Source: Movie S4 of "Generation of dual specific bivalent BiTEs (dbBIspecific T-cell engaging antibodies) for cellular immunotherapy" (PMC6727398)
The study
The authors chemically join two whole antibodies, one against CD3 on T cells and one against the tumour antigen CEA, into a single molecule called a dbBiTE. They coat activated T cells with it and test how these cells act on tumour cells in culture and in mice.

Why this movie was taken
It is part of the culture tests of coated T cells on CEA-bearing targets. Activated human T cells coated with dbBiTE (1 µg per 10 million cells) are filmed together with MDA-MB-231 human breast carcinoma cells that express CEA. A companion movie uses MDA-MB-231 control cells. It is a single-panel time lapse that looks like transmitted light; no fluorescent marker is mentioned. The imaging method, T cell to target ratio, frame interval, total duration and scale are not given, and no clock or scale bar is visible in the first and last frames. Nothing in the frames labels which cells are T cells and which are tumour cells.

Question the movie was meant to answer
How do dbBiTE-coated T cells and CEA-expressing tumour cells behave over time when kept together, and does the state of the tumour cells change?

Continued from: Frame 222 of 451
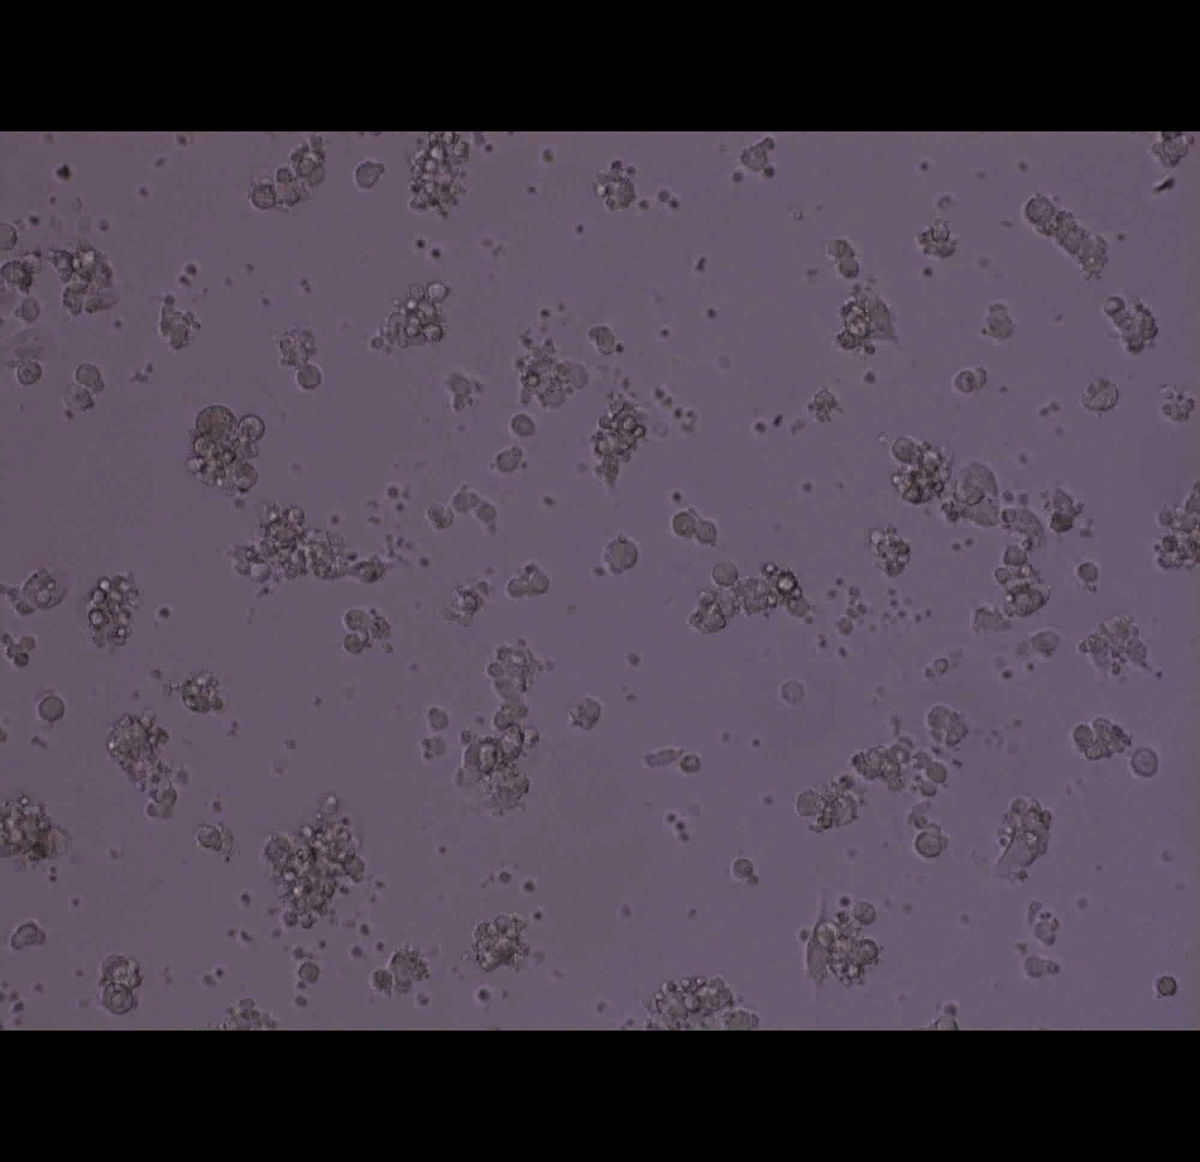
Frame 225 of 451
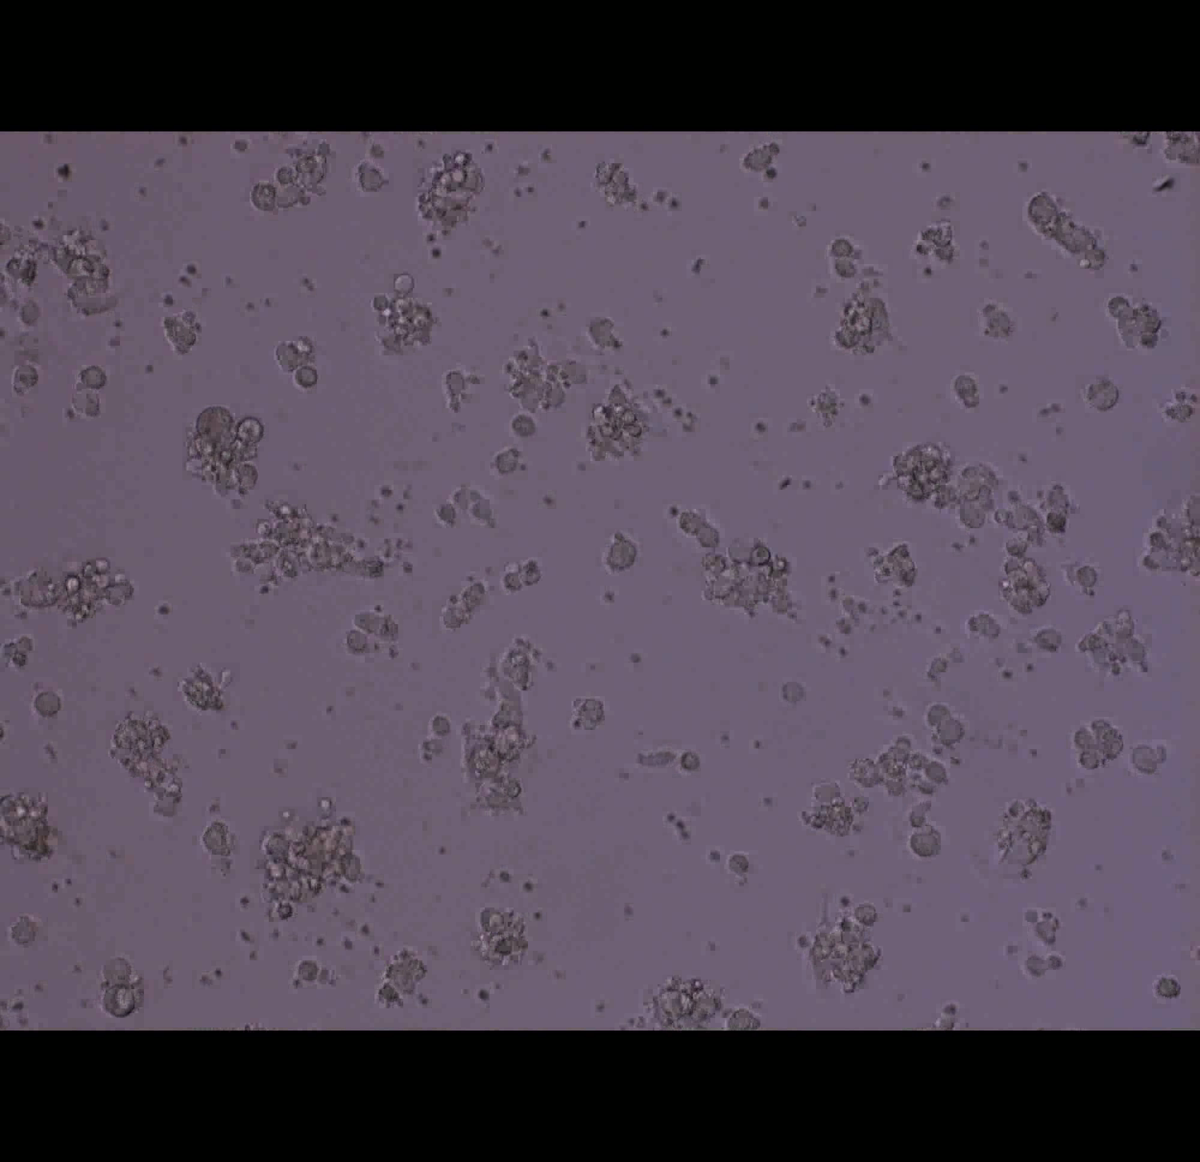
The mixed clumps are pulling together, and several of the spread cells at their margins are retracting. At the far left, a compact clump and the large pale cell beside it have joined early in the interval. Right of centre, an open chain has then gathered into a denser mass, and the tapered cluster above centre has drawn in its lower tip. Crawling T cells and contractile adhesion, possibly stabilised by CEA–CD3 bridging, would explain this, since most single cells barely move.

The flat sheet on the lower-right cluster has shrunk to a thin pointed remnant, and the tapered margin of the clump above it has rounded. These are two of the margins I took as signs of resistance, so that spreading was short-lived. Target injury could cause it, but ordinary retraction or tugging could too. The upper-right sheet is narrower but still present.

The upper-left spheres persist, and a smooth sphere now stands clear on the clump above them, without rupture. Swelling is possible; lysis is not shown.

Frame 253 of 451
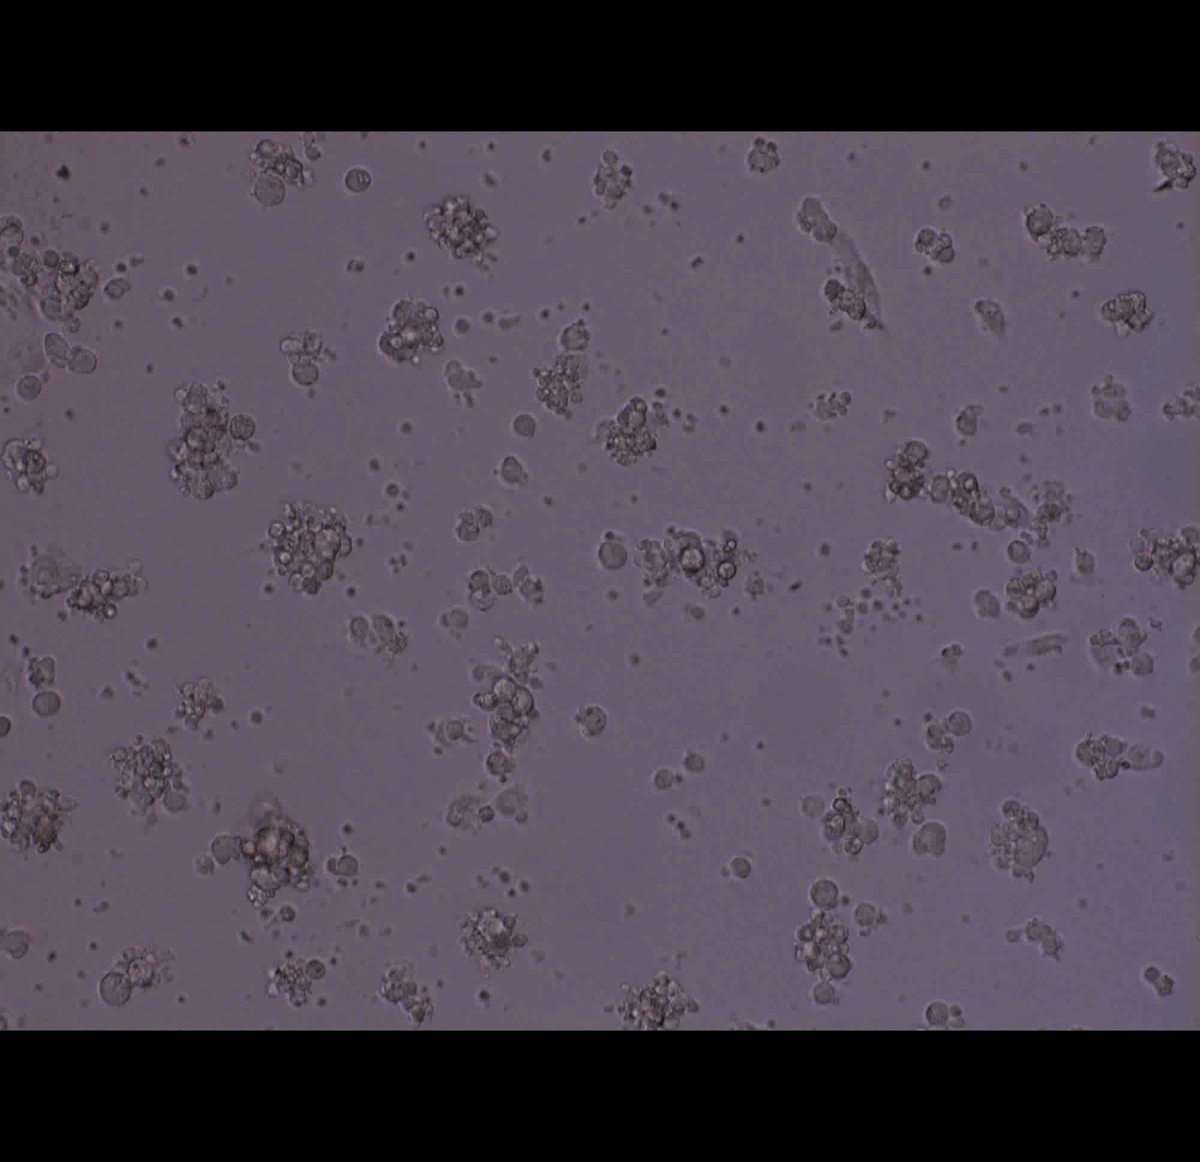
The mixed clumps are compacting while some probable tumour cells spread again, so attachment still works in part of the target population. At upper right, the pointed sheet lengthens around mid-interval into a long, flat cell spanning two small clusters, and an isolated lower-right cell becomes a flat spindle. My last note's margin retraction was therefore not a general trend. The reverse also occurs: the elongated daughter in the lower mid-field rounds up beside its sister, which is more likely ordinary retraction than injury, since no other cell touches it.

Left of centre, the tailed chain gathers early into a rounded mass. The large lower-left clump narrows late as a big round cell comes to lie against its side; its blurred top suggests that cells are piling upward, probably through crawling T cells and contractile cell–cell adhesion.

The largest sphere on the upper-left clump and the one on the clump above it lose their distinct outlines early. Collapse of swollen cells is possible, but rotation or covering fits too, and I see no clear lysis.

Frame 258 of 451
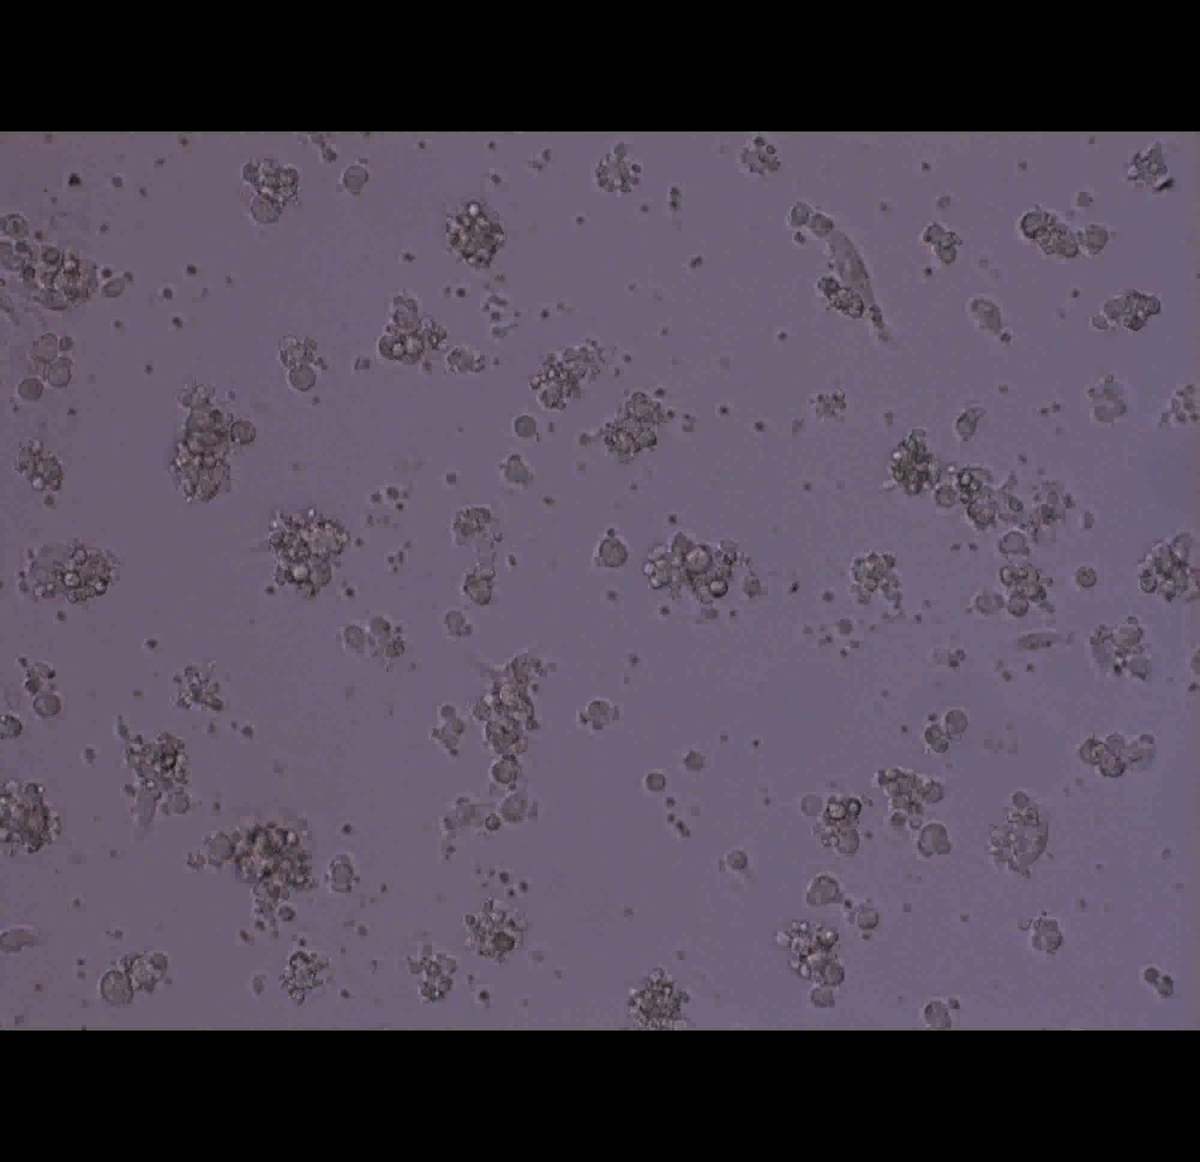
The mixed clumps keep merging, while spreading among the larger cells remains brief and uneven. At far left, a clump and the pale cells beside it draw into one mass, and two neighbouring groups above mid-field join; crawling T cells and cell–cell adhesion probably pull them together, as isolated cells move little.

The long, flat upper-right cell still spans its clusters, and a tapered extension appears below a left-hand clump late in the interval, so some probable tumour cells keep working adhesions and actin. By contrast, the isolated lower-right spindle shortens, and a flat tongue on a nearby clump retracts early into a knobbly margin. Granzyme-driven injury could do this, but so could ordinary retraction or T-cell tugging.

The large lower-left clump quickly loses its blurred top and broadens, so any upward piling was temporary. In the mid-field column, smooth rounded outlines give way to grainy texture, but covering or a focus change could explain that; I see no clear lysis.

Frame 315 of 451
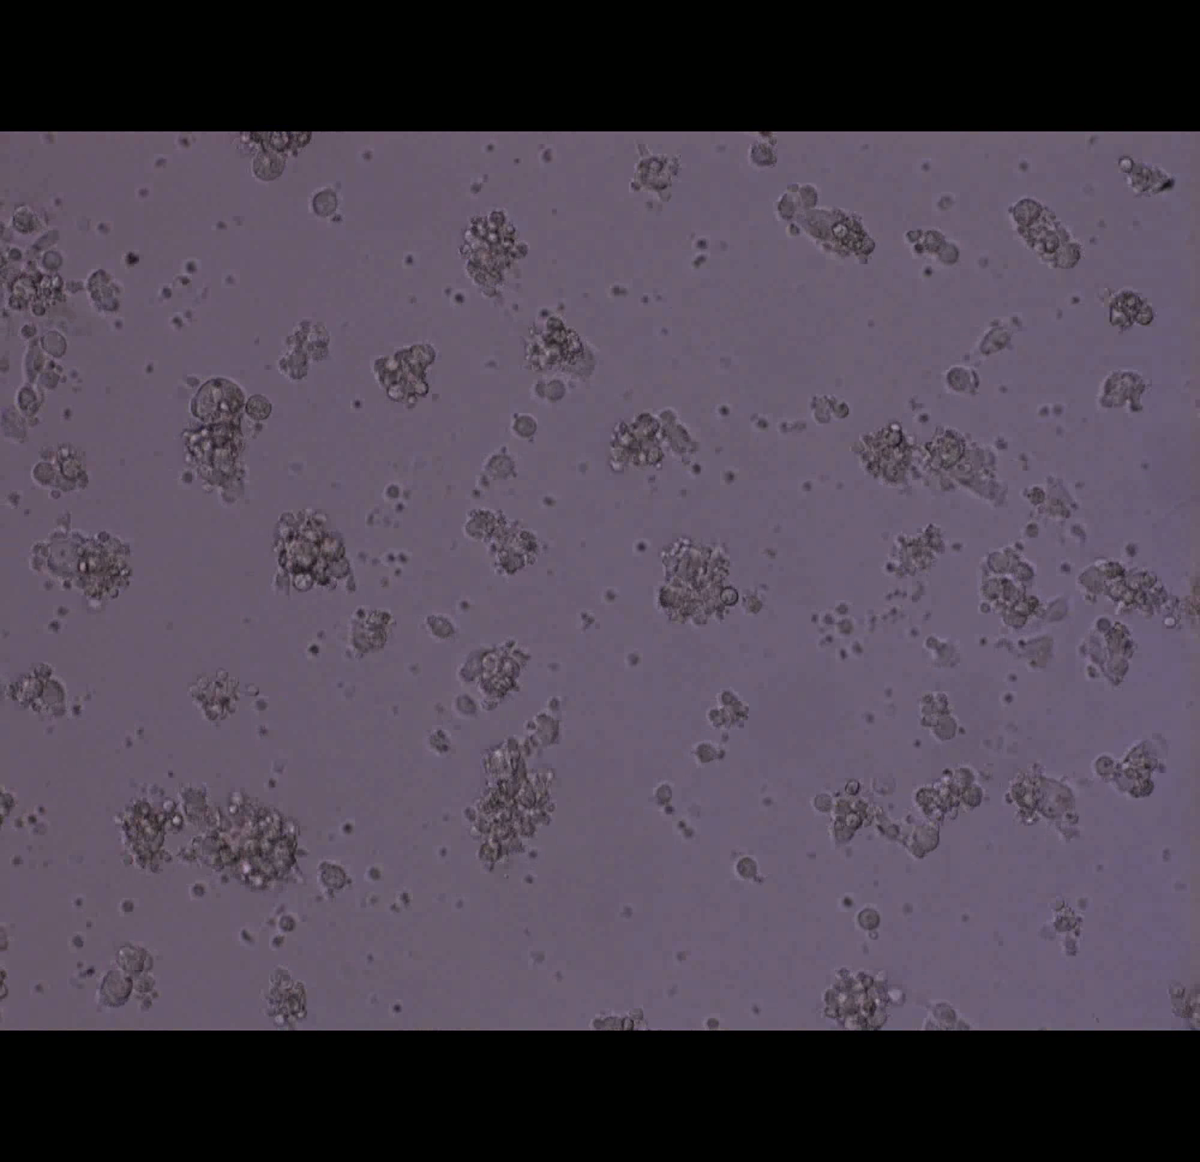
The mixed clumps keep enlarging, while cells within them spread and retract by turns. At lower left, two large clumps gradually close their gap and touch, and the mid-field column gathers cells beneath it into a longer mass. T-cell crawling and cell–cell adhesion probably draw these groups together.

The long, flat upper-right cell retracts early into a compact cluster, but a flat, elongated margin returns late. The isolated lower-right spindle likewise becomes small and ragged, then flattens again. If these are the same cells, their adhesions and actin still work, so rounding up is not reliable evidence of lethal injury.

On the upper-left clump, a very large, clear-rimmed balloon with grainy contents appears late. Water entry after perforin damage would fit, as would a large vacuole or a cell rolling into focus. A smaller rimmed sphere sits at the edge of the mid-field clump. Neither visibly ruptures, so target injury is plausible but killing remains unproven.

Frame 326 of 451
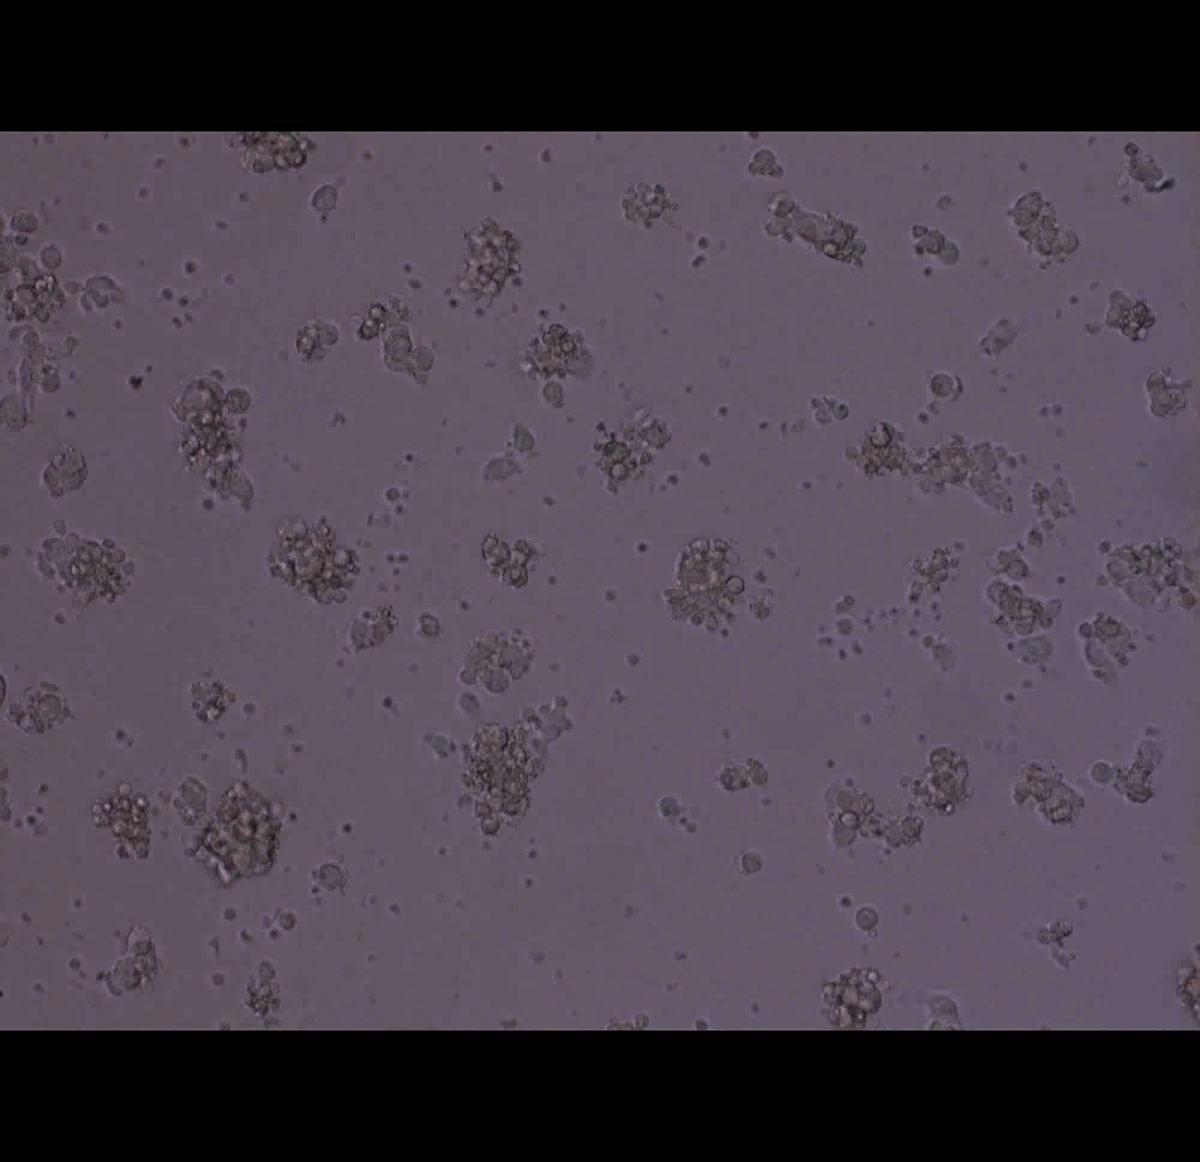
The mixed clumps are compacting individually rather than continuing to merge, so contacts between them are weaker than cohesion within them. At lower left, the two large clumps that had just touched separate again: the larger one rounds into a dense mass, leaving a pale knot of cells in the gap. The mid-field column likewise shortens and thickens. Contractile tugging by T cells and their neighbours would do both. Conversely, a compact cluster in the upper left half opens late into a chain, with pale elongated cells below a darker group.

The upper-left clump's very large balloon stays in place beside the same attached round cell, although its rim softens towards the end as smaller cells lie over its base. It has not ruptured or collapsed, so a lasting swollen cell or a large vacuole explains it better than terminal lysis. The mid-field rimmed sphere also persists. A pale, tapered extension now leaves the base of the upper-left clump, so some cells there can still spread; lysis remains unproven.

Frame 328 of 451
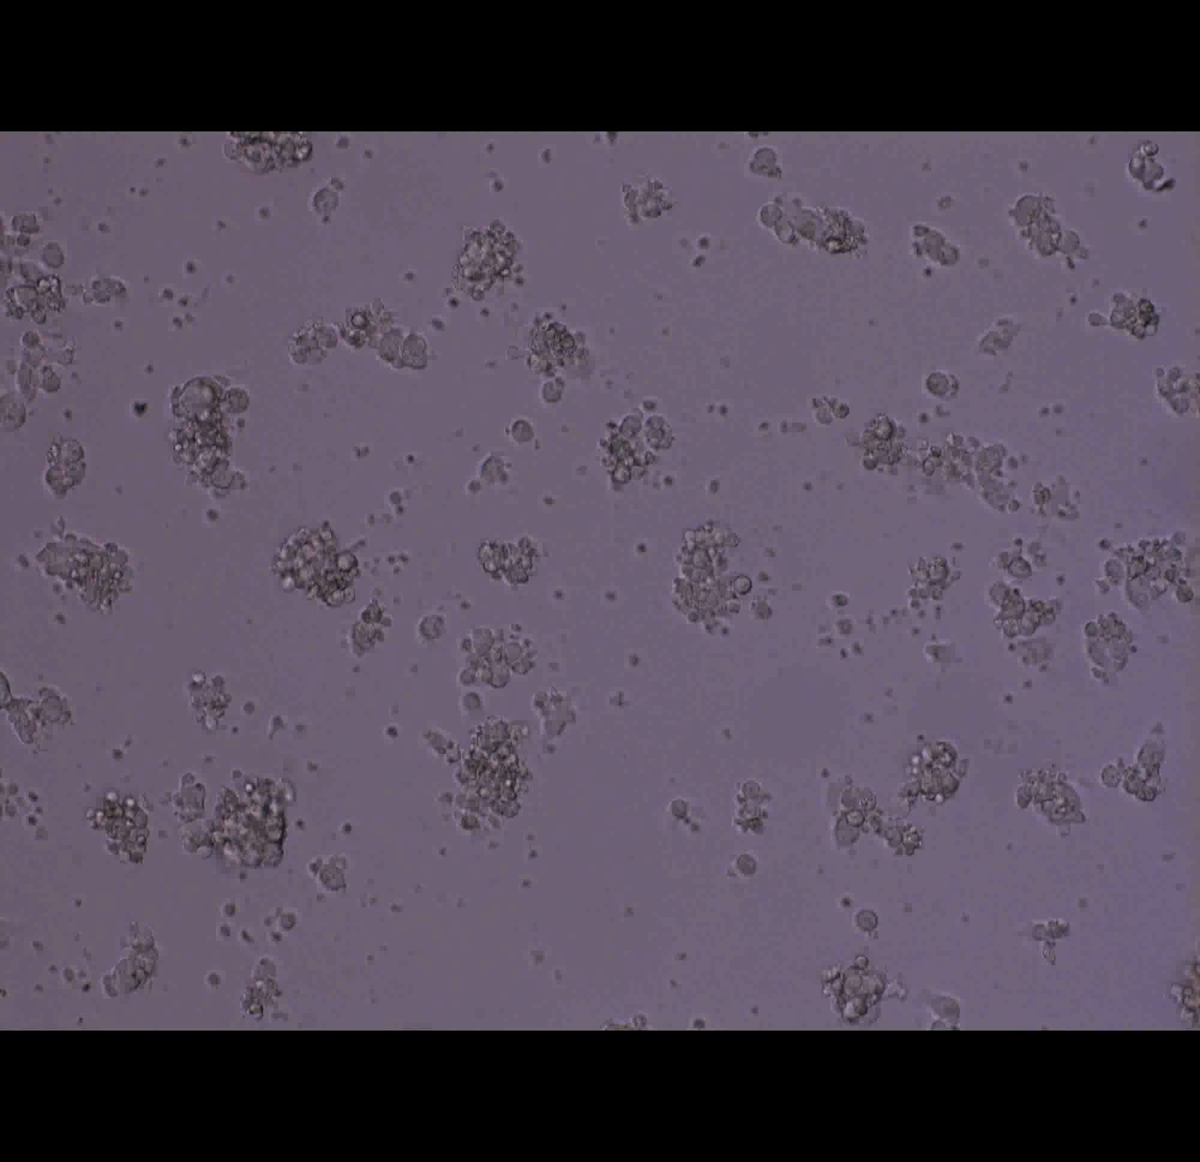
The coated T cells and their neighbours are still reshaping the mixed clumps, mostly by loosening weak contacts, with no clear new death. A pale group pulls free from the flank of the mid-field column, and the compact clump above and right of it stretches into a looser, two-lobed body, while single large cells nearby stay round and hold their places. The light flickers, but cells move little further in these two steps than in most others, so this is the usual pace of remodelling.

Spreading remains reversible among the probable tumour cells. The tapered extension at the base of the upper-left clump retracts, and the elongated pale cells in the chain beside it round up as the chain lines up with a small neighbouring cluster. Meanwhile, flat or pointed margins emerge on two lower-right clumps, so some cells there can still adhere and extend.

The large balloon is still on the upper-left clump, its rim clearer again. The mid-field rimmed sphere also persists unruptured.

